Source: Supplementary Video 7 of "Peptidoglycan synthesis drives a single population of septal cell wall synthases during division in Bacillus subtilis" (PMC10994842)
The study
The authors image single molecules of PBP2B, a transpeptidase of the division machinery, in live B. subtilis, and ask how its dynamics relate to septal peptidoglycan synthesis and to treadmilling of the tubulin homologue FtsZ.

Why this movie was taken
It is one of two example videos of cells treated with 10 µM PC190723, an antibiotic that binds FtsZ and arrests its treadmilling. The cell (strain SH147: HaloTag–PBP2B, GFP–FtsZ, Δhag; rich medium, 30 °C) stands upright in an agarose micro-hole, so one division septum lies in the imaging plane and is viewed end-on. The single grey channel shows HaloTag–PBP2B, sparsely labelled with JFX554 dye (250 pM) so that single molecules can be seen; GFP–FtsZ is not shown. Ring-HiLO illumination, 561 nm laser, 500 ms exposure, one frame per second; the printed clock (min:s) runs from 00:00 to 02:28. Scale bar 1 µm.

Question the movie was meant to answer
How do individual PBP2B molecules behave at the division septum when FtsZ treadmilling is arrested?

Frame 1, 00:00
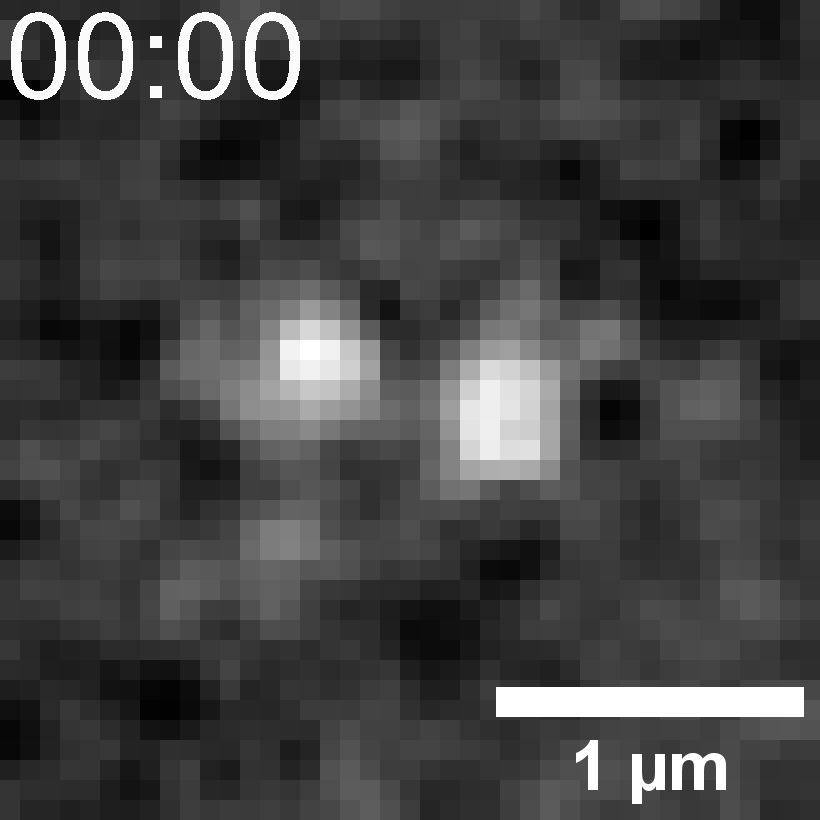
At mid-cell, this *B. subtilis* cell builds its septum, a disc of peptidoglycan that closes inward from the wall. PBP2B spans the membrane, with its transpeptidase domain outside, where it crosslinks new glycan strands, from other work made largely by its partner FtsW. On the cytoplasmic side, FtsZ filaments treadmill around the division site, adding subunits at one end and losing them at the other, and help organise and condense the machinery. PC190723 stabilises the filaments and stops this turnover, so the experiment separates two possible motors: if treadmilling pulls PBP2B, molecules should stall; if wall synthesis drives it, they should keep moving around the ring.

At the start, at least two labelled PBP2B assemblies or molecules occupy the division plane, about 0.65 µm apart. That spacing fits positions across a septal ring, although the ring itself is not visible because most PBP2B is dark. One signal is compact, as expected for a single molecule that stayed nearly still through the 500 ms exposure. The other is broader and elongated, probably two neighbouring molecules, or one that moved slightly. Both being resolved argues against fast free diffusion in the membrane, which would smear them. One frame cannot distinguish bound and immobile from slowly processive.

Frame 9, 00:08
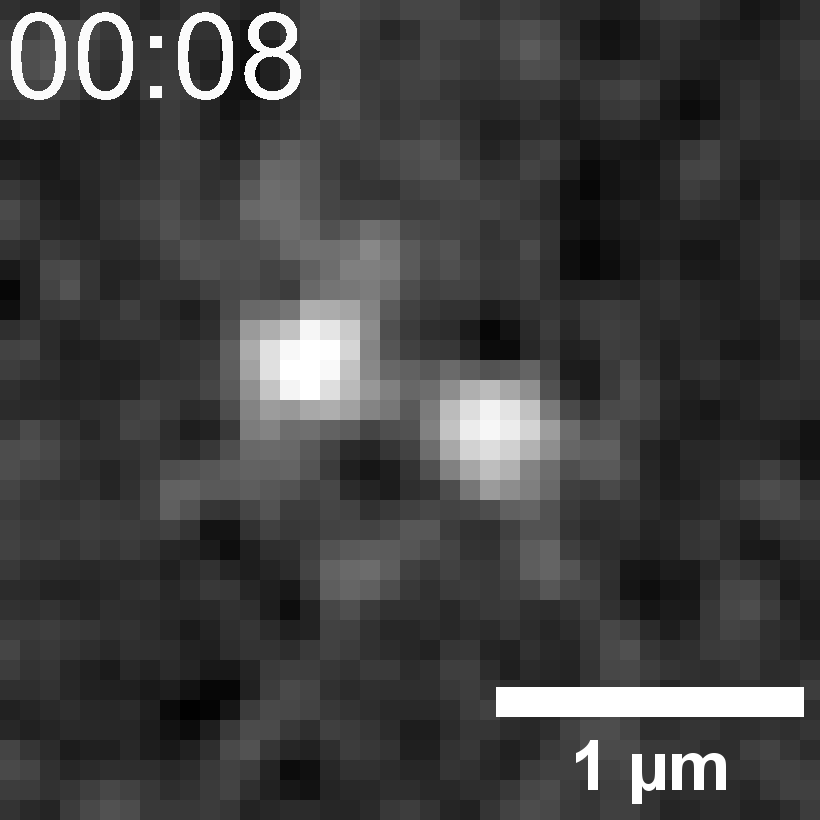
Both PBP2B signals persist at the division plane for all 8 s, so these molecules are held there rather than diffusing freely in the membrane. The signal that was elongated at the start is compact from 1 s onward, which makes one molecule that moved a little, or noise, more likely than two neighbours.

The two molecules may differ. One wavers about its starting place with no net travel, as an immobile synthase would. The other shifts gradually by about 70–80 nm, near 10 nm/s, roughly across the line joining the pair, as a slow path along the ring would run. That is only about one camera pixel, so it is a hint of processive motion, not proof. The shift is not shared, which argues against whole-cell drift.

If it continues, it would support synthesis-driven movement without treadmilling. The still molecule could be waiting for substrate or bound but inactive; its stillness alone does not implicate FtsZ.

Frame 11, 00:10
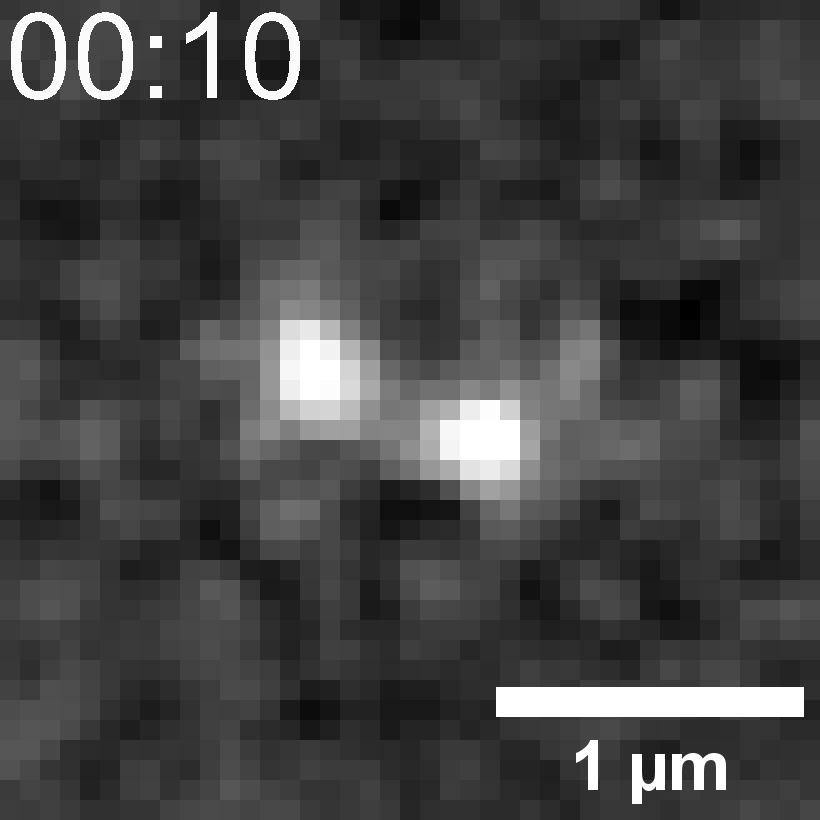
Both PBP2B molecules remain held at the division plane, and the one that had begun to shift goes on in the same direction. It adds only some 35–40 nm in these 2 s, which alone is close to the position jitter of single dyes, but it is now about 0.1 µm from where it started, near 10 nm/s overall. Its partner wavers by a similar amount around a place it has not left since the start.

The spacing narrows from about 0.64 to 0.58 µm. Because one molecule has a net displacement over 10 s and the other does not, drift of the whole cell is a poor explanation, although it could contribute to a second-to-second shift. Slow, steady travel of one synthase is becoming the simpler reading, with wandering around a binding site still possible.

The mover is brighter than at 8 s, probably from dye or focus fluctuation rather than recruitment of more PBP2B. The pair so far look different: one advancing complex, one held complex that may be idle or waiting for substrate.

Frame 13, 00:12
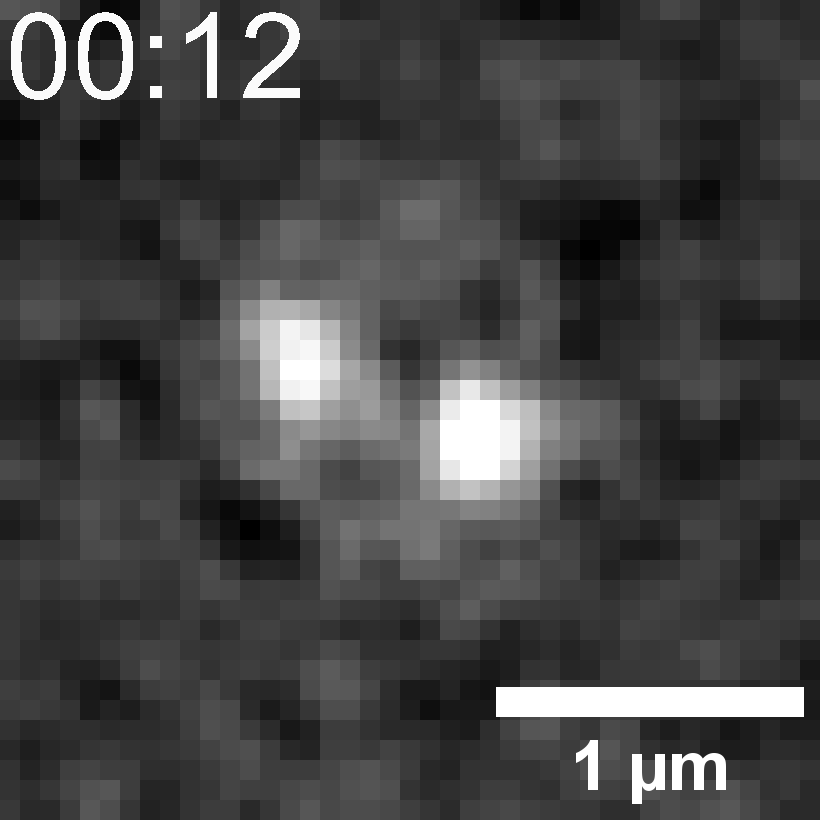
Both PBP2B molecules stay held at the division plane, and over only 2 s neither travels far enough to be told from noise. The molecule that has been advancing keeps its course: it moves about 10–15 nm now and sits about 0.12 µm from where it started. The larger jump, some 50 nm in the last second, belongs to the other molecule, while its signal is weak and irregular, and it points back toward places that molecule has occupied before.

The spacing is about 0.62 µm, up from 0.58 µm at 10 s, because of that jump rather than any reversal of the mover. A jitter of this kind adds to nothing over time, as expected of a bound synthase that wavers about one site, whereas wall-synthesis-driven motion should add up in one direction along the ring. By that test the steadier-looking molecule is the better candidate for an active synthase, and the more restless one for the non-translocating PBP2B. The brightness changes are probably dye or focus fluctuation, so they do not show PBP2B joining or leaving.

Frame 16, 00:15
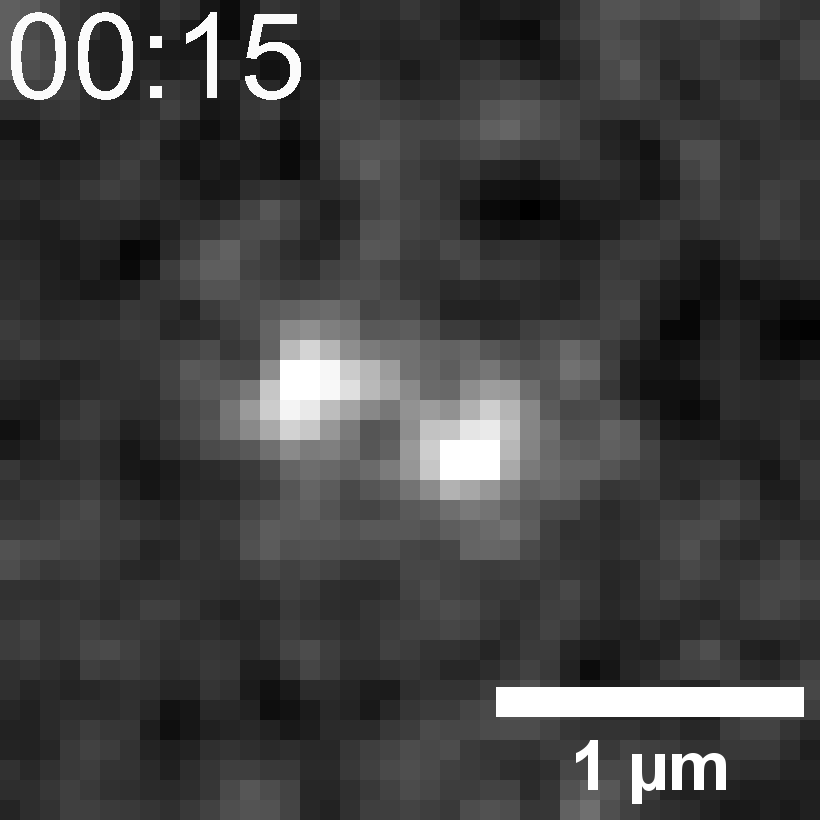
One PBP2B molecule has now travelled about 0.16 µm along the division plane in 15 s, near 12 nm/s and in a consistent direction, while its partner has no net drift over the same time. The last 3 s add some 35 nm of this, too little to judge alone; it is the accumulation that shows directed movement. The partner jumps by up to about 80 nm between single exposures but returns, so its fluctuations look like jitter around one bound position.

Their spacing falls from about 0.64 to 0.55 µm over the 15 s. Drift of the cell would carry both together and cannot close this gap. One signal broadens briefly at 14 s and is compact but weaker a second later, more like dye noise than PBP2B joining or leaving.

The pace is well below the median of about 27–28 nm/s reported for FtsZ treadmilling in condensed, untreated B. subtilis rings (PMC8079713), and treadmilling should be arrested here anyway. Slow synthesis-driven movement fits better, although the movie does not report synthesis itself.

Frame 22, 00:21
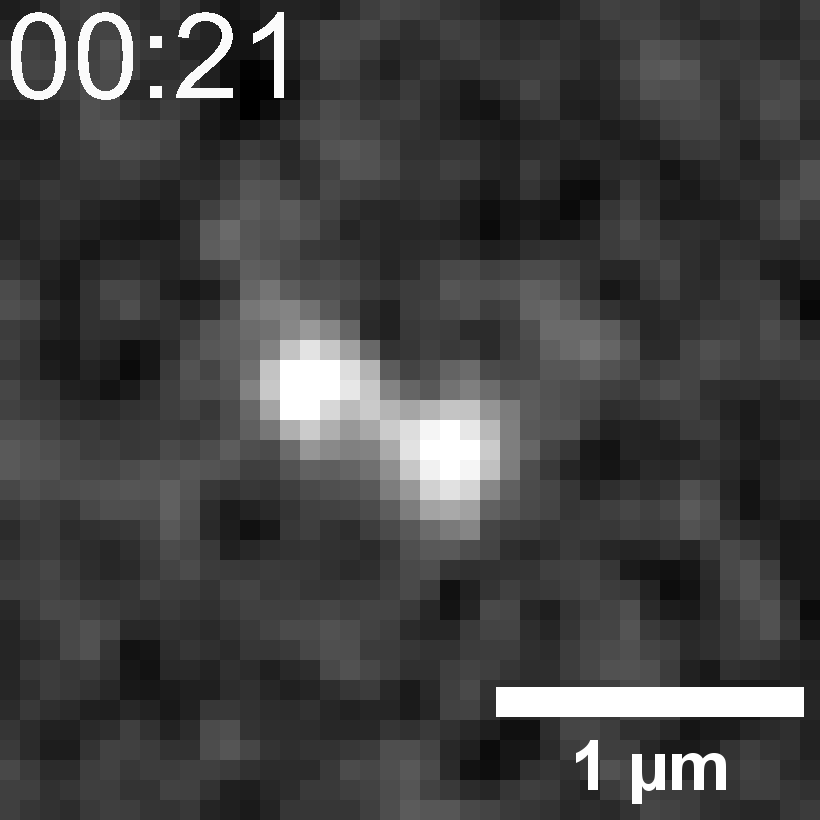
The moving PBP2B molecule keeps advancing along the septum while its partner stays put. It covers another 80–90 nm between 15 and 21 s, near 15 nm/s, in the same general direction as before, and is now about a quarter of a micrometre from its starting place. The partner stays within about half a camera pixel on average, so it serves as a reference against whole-cell drift, and the gap between the two falls from about 0.55 to 0.49 µm.

The step between 16 and 17 s looks large because the signal was irregular at 16 s; from 17 to 21 s the molecule still creeps forward, more slowly. A processive run with uneven progress fits better than a single hop between binding sites, since the displacement adds to the steady travel of the first 15 s.

The still partner looks increasingly like a bound, non-translocating PBP2B, either idle or waiting for substrate. Constriction of the septum would be too slow to bring the two together in seconds. Two molecules on one septum therefore behave differently under the same drug.

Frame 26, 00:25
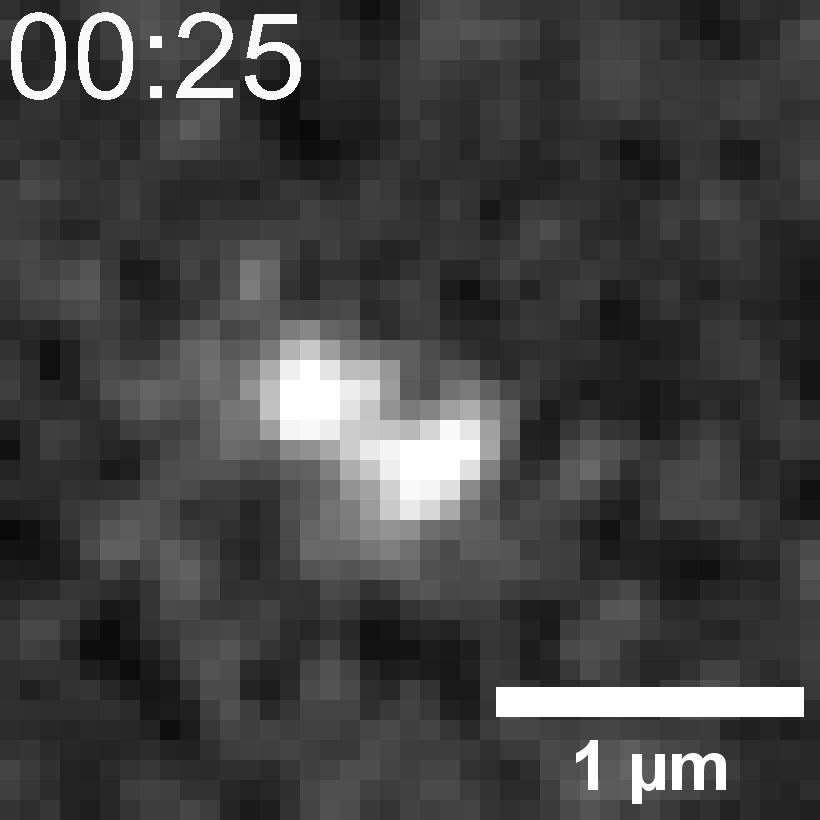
The mobile PBP2B molecule continues its run along the division plane, advancing about 90 nm in 4 s, its quickest stretch so far at roughly 20–25 nm/s. It has now covered some 0.3–0.35 µm in 25 s, averaging near 13 nm/s, along a gently curving path, as travel around a ring would give. The gap to its partner falls from about 0.49 µm to 0.42 µm. The partner only jitters, so whole-cell drift does not account for the approach.

A synthase complex adding and crosslinking glycan could move this way without FtsZ treadmilling, whereas the partner still behaves like a bound, idle PBP2B. The 4 s burst itself is uncertain, because the signals now overlap, which can bias their apparent positions, and the mobile signal is irregular at 25 s. The 25 s run is much firmer: molecules wandering around a site would not gain distance in proportion to time. Both molecules dim somewhat at 22 s and recover, probably from focus or illumination rather than unbinding.

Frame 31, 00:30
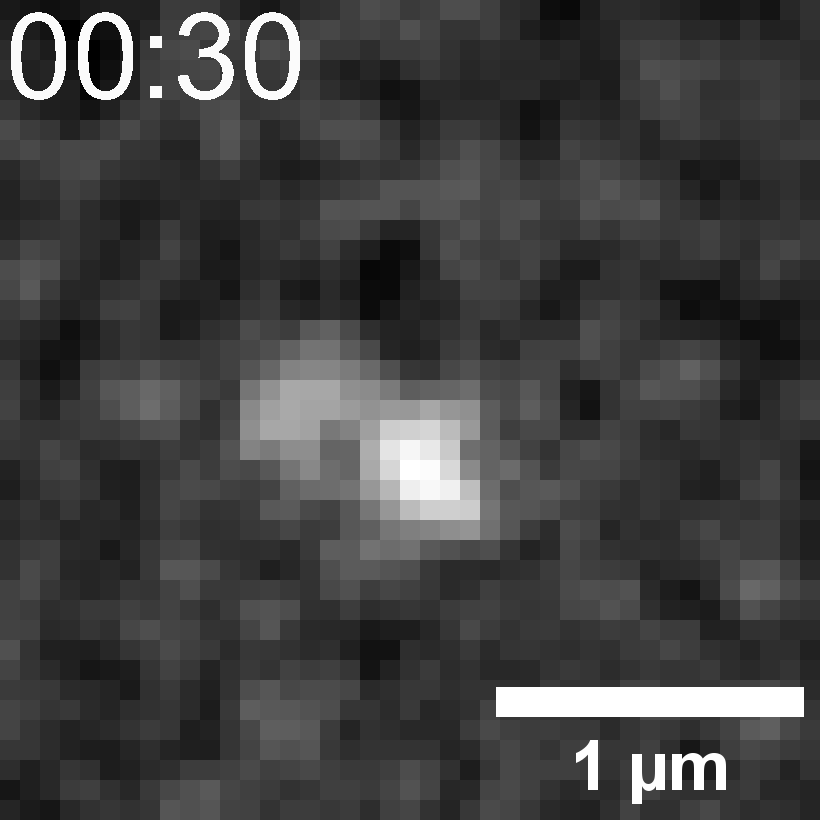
The mobile PBP2B molecule pauses: after some 0.3–0.35 µm of travel it gains no distance along its path between 25 and 30 s, although another 5 s at its earlier 13 nm/s would have added about 65 nm. The gap to its partner swings between about 0.39 and 0.46 µm from second to second, partly because the overlapping signals bias each other's positions. A synthase that has finished a strand, run short of substrate or met an obstacle would stop like this while staying bound, but the movie cannot tell which. Both molecules creep slightly the same way over the last 15 s, by up to about 70 nm, so a little cell drift may be mixed in; it cannot explain the earlier closing of the gap.

At 30 s both molecules dim, one to a weak, diffuse signal. The shared part suggests focus or illumination. The extra loss from the partner could be blinking, bleaching partway through the exposure, or PBP2B detaching and blurring as it diffuses. A single dim frame cannot separate these; a return at the same place would argue against bleaching or release.

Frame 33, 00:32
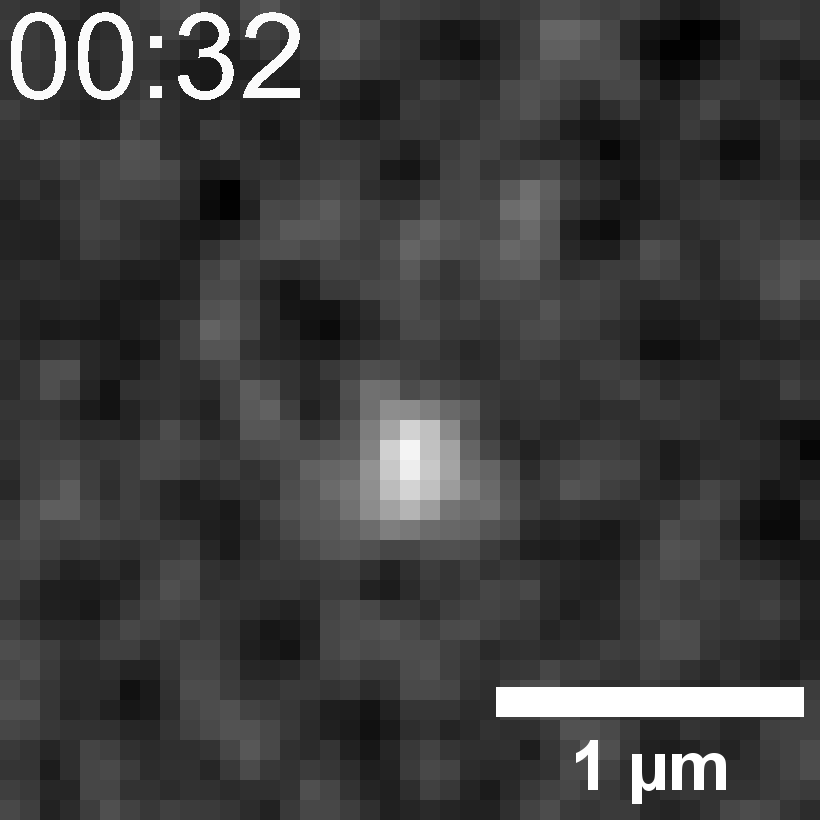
One PBP2B signal is lost from the division plane while its neighbour stays bound. The molecule that was weak and diffuse at 30 s does not return at 31 or 32 s; only patches at background level remain near its place. Such an abrupt loss fits a single dye bleaching, probably partway through the 30 s exposure. Release of PBP2B into the membrane, where fast diffusion would blur it, remains possible, and so does a longer dark state, so this does not measure how long a synthase stays at the septum.

The survivor holds its position to within about one camera pixel, with no directed run. It brightens at 31 s and dims by 32 s, which is more likely dye or focus fluctuation than the lost molecule joining it: covering about 0.4 µm in a second would be far too fast for synthesis-driven motion. With its neighbour gone, overlap no longer biases the survivor's position, but the reference for cell drift is lost too.

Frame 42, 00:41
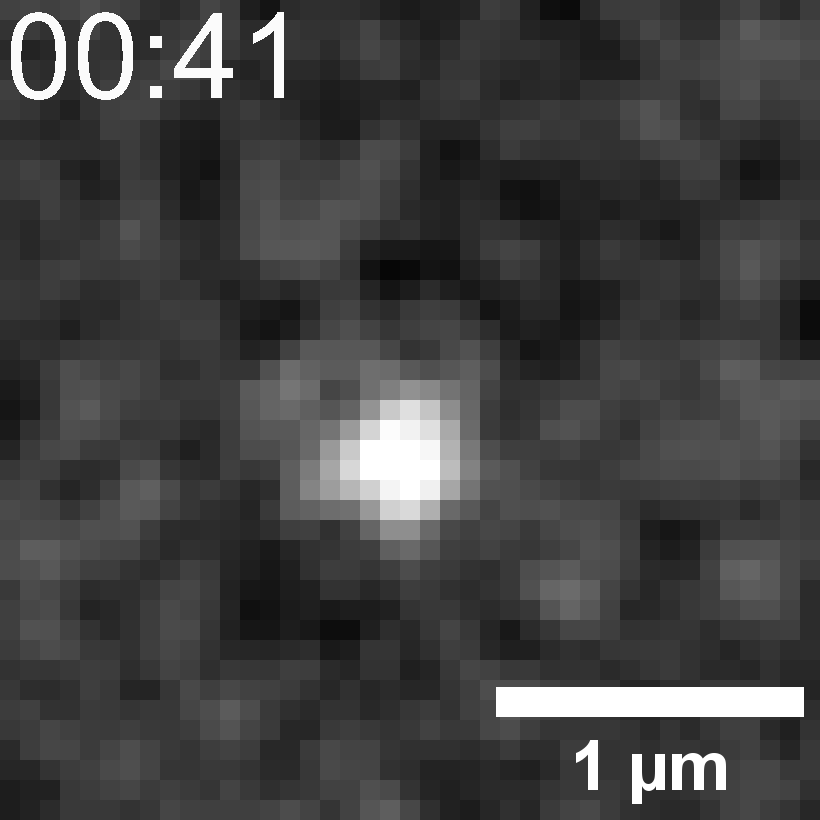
The remaining PBP2B molecule stays bound and creeps onward along the same path. It holds within a fraction of a camera pixel until 36 s, then moves some 40–50 nm, ending about 50–60 nm beyond its 32 s position, roughly 7 nm/s on average. The direction continues the earlier run around the plane, which favours slow or interrupted processive movement over random wandering. The pace is about half that of the first 25 s, and 20 nm/s, which would have given about 180 nm, is excluded. Small cell drift could contribute, now that no second molecule serves as a reference.

A synthase that adds glycan in bursts, with waits for substrate or for room in the wall, would advance in this uneven way, but the movie does not show what sets the pace.

The signal recovers by 34 s and stays bright, so the 32 s dip was transient, probably focus or dye fluctuation. Its uneven outline at 40 s could reflect slight motion during the exposure or noise, and does not establish a second PBP2B. The lost neighbour has not clearly reappeared, making a brief blink less likely than bleaching or release.

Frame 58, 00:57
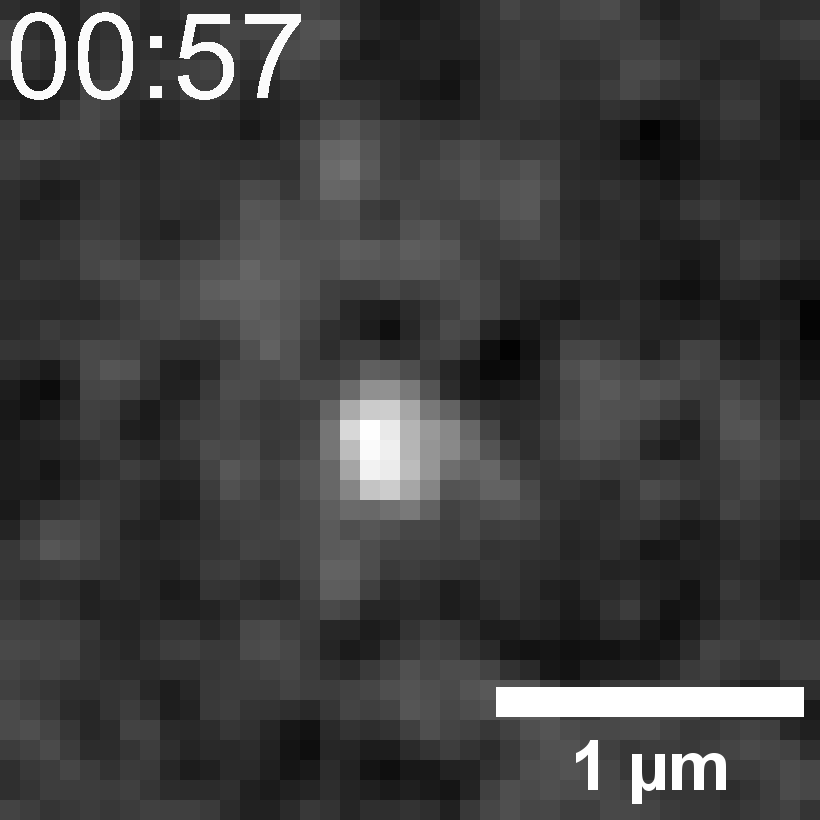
The surviving PBP2B molecule takes one more short advance and then pauses. Between 41 and 46 s it moves 50–60 nm onward in the same direction as before, then holds its place to within about half a camera pixel through 57 s, with no measurable net travel. Steady movement at even 10 nm/s would have carried it 110 nm during that hold, so this is a real stop of about 11 s and not a slow advance hidden in the noise. The jitter during the hold also shows how little a bound, non-translocating molecule wanders here, which makes the earlier one-way shifts harder to dismiss as wandering, though cell drift cannot be checked without a second molecule.

If this is the same molecule throughout, it has stayed at the division plane for nearly a minute, so attachment does not require continuing FtsZ turnover. During the pause it could be held in a complex that is idle or waiting for substrate. Its dimming at 57 s is probably dye or focus fluctuation, since it remains compact and in place.

